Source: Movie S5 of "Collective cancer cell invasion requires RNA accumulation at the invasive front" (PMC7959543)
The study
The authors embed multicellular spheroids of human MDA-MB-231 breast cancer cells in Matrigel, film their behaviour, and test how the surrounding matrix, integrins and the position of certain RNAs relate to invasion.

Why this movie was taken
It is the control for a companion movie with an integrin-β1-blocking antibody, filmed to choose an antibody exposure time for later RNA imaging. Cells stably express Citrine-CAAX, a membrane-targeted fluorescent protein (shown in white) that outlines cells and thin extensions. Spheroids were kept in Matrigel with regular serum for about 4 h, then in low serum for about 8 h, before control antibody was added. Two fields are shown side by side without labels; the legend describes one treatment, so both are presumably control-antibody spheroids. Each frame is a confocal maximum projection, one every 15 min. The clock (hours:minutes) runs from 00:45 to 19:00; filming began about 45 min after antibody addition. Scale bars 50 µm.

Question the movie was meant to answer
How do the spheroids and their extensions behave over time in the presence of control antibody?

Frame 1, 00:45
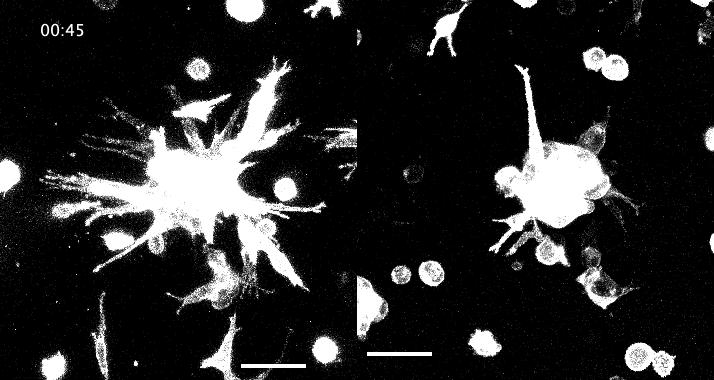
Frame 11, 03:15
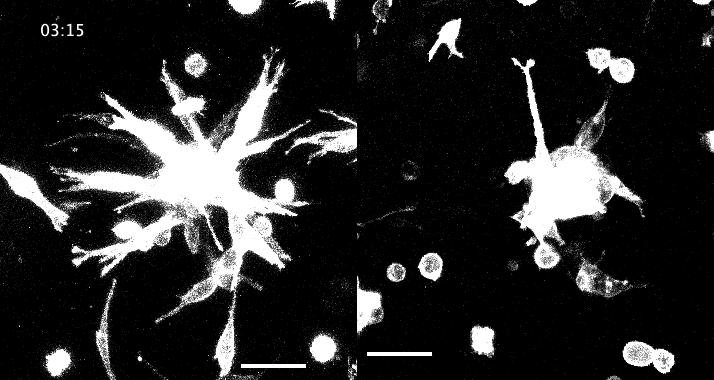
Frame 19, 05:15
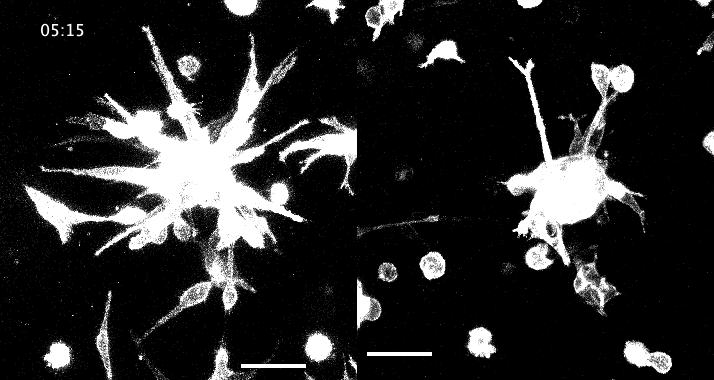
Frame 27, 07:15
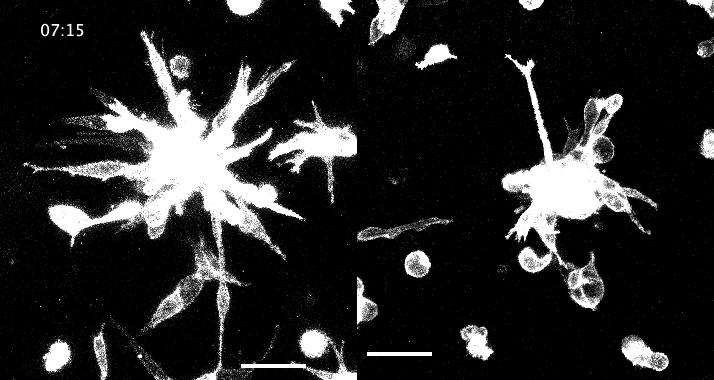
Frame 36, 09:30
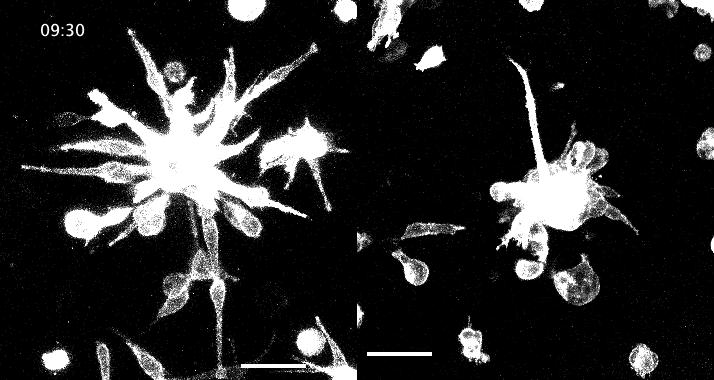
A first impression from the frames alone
One extension holds its tip for over 11 h while the body moves away, then recoils in a single frame interval. Frames: the forked tip stays almost in place from 00:45 to 12:15 while the exposed shaft is drawn out from about 62 to 99 µm. The bulk then loses about 20 µm within 15 min and shortens slowly until 15:00. The core shows no equally abrupt jump at release. Established: integrin anchorage and actomyosin tension can load a process until it detaches. Inference: the extension acted as a tether that the drifting body stretched, and it failed suddenly. The quiet core suggests the load was small beside the body's other attachments, or that the shaft contracted actively after its tip disassembled. Either way, a long extension would mark a held anchor and not an advancing front, which matters if extension length is read as invasiveness.

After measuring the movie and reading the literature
Retracting cancer-cell arm leaves a beaded trail
One long arm of a tumour spheroid held its fork in place for hours, then most of its bright content pulled back within 15 minutes and left a row of membrane-labelled dots where the arm had been; in this single case that looks like retraction with material left behind and not a clean anchor snap.

This rests on 1 arm in 1 of 3 fluorescence movies opened, with no marker for adhesion, force or vesicles. What happened can be described; why cannot be tested here.

In the right-hand control spheroid one long forked arm is present from the first frame. Its fork stayed within about 3 µm of one position until about 09:00; afterwards the branches remodelled and the match is poor. Tip-to-core distance grew from 96 to 124 µm by 11:30. The first reader credited this to the body leaving a held tip. My tracks divide it about equally: a distal branch grew out about 14 µm and the core receded about 13 µm. Loose objects did not move together, so this is not stage drift.

The abrupt event is real. Between 12:15 and 12:30 the bright tip edge dropped 13-26 µm, depending on threshold, and the core moved less than 1 µm. Yet it was not a clean detachment. The fork had vanished by 12:00 and distal brightness fell for two intervals before. At the drop the shaft thinned, and a faint strand with dots remained on the old path. Four distal dots 4-5 µm apart kept their places from about 15:15 to the end at 19:00, and the outermost from 12:30; flanking areas were empty until new branches entered one. Other dots came and went, and a patch match suggests some rearrangement before that. If the tip anchor alone had failed, the tip material should have come back with the arm; here some stayed.

The best reading is retraction with membrane left to bead, as in retraction fibres and migrasomes. Membrane identity, adhesion and contraction are inferred. The paper's laminin peak at protrusion tips is consistent with a held tip. Rupture inside the arm, or two overlapping processes as in a left-field arm, remain possible.

The trail is not general. Of three S5 retracting regions viewed closely, one left dots, one a strand, one nothing. In the integrin-block movie 0 of 3 cropped regions show a trail, but gain differs, the control left field is nearly as empty, and spots persist beside the blocked spheroid. Integrin dependence is not shown. After 15:00 the stalk grew new branches beside the trail, so the arm was not dying.

The source text and figures checked do not describe the event. Tensed integrin-bound spheroid arms, MDA-MB-231 membrane fragments and integrin-dependent migrasomes are published. What is left is one live example in Matrigel. The warning about reading arm length as advance stands only in part: half of this arm's lengthening was outward growth.

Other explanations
1. Sudden failure of the tip anchor with elastic recoil (first reader; about 15%). For: a large one-interval drop, a fixed fork early on. Against: labelled dots remain at the former tip, dimming came earlier, the shaft thinned, the core did not visibly move. Rupture inside the arm, proximal to a held tip, cannot be excluded at 15 min, and recoil speed cannot be measured.
2. Two overlapping processes, a bright one withdrawing to expose a dim one (about 12%). For: a left-field arm does this at frames 44-56; a faint strand is present here too. Against: here the remainder becomes separate dots.
3. Tilt or focus change (about 5%). Against: maximum projection, neighbours do not dim together, dots stay on the path. Not testable without the z-stack.
4. Local death or fragmentation (about 3%). Against: the stalk grows new branches after 15:00.
5. Stage drift or splice: rejected.

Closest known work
Nearest for the arm: PMC10605924 (passages opened). 30-100 µm integrin- and myosin-II-dependent spheroid arms pull matrix, extend and retract; laser ablation gives about 1 µm matrix snap-back. Differs: basement membrane/collagen; no trail in the passages read. This covers the tether idea.
Nearest for the trail: PMC7733495 (passages opened). MDA-MB-231 cells shed membrane fragments, called migrasomes, in their wake on collagen I. Differs: single cells on a coated surface.
PMC5674152 (passages opened): integrin-matrix pairing, including laminin, sets migrasome formation. Differs: 2D, other cell lines.
PMC9091308 (passages opened): MCF10CA cells leave vesicle-rich trails, similar tendency reported in 3D and chick membrane. Differs: trails of migrating cells.
PMC13768457 (passages opened): MDA-MB-231 spheroid protrusions extend, retract and pull matrix; no remnant in passages read.
Search listings only, not opened: PMC6863396, PMC11900186.
Left as new: one live example of a spheroid-attached arm in Matrigel leaving dots on retraction.

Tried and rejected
Rigid drift: rejected. Duplicate or spliced frames: frame differences smooth at the event. Noise dots: flanks empty through frame 71. Patch matching of the trail to frame 51 did not confirm full immobility: shift near one dot spacing from frame 56, score 0.6-0.7. Whole-field search for persistent dots was swamped by text, scale bars and cell edges, though it did list spots by both right spheroids. Vacated-area test: S5 right 6 dots (5 by this arm), S5 left 1, S4 left 1, S4 right 0; too few to claim integrin dependence, and it misses most of the visible trail. Automatic base detection failed in frames 16 and 18-31 and 66-71. The second dot string by the S5 right spheroid was not traced to a retraction. Not possible here: adhesion markers, matrix beads, z-stacks, fast frames, laser cuts.

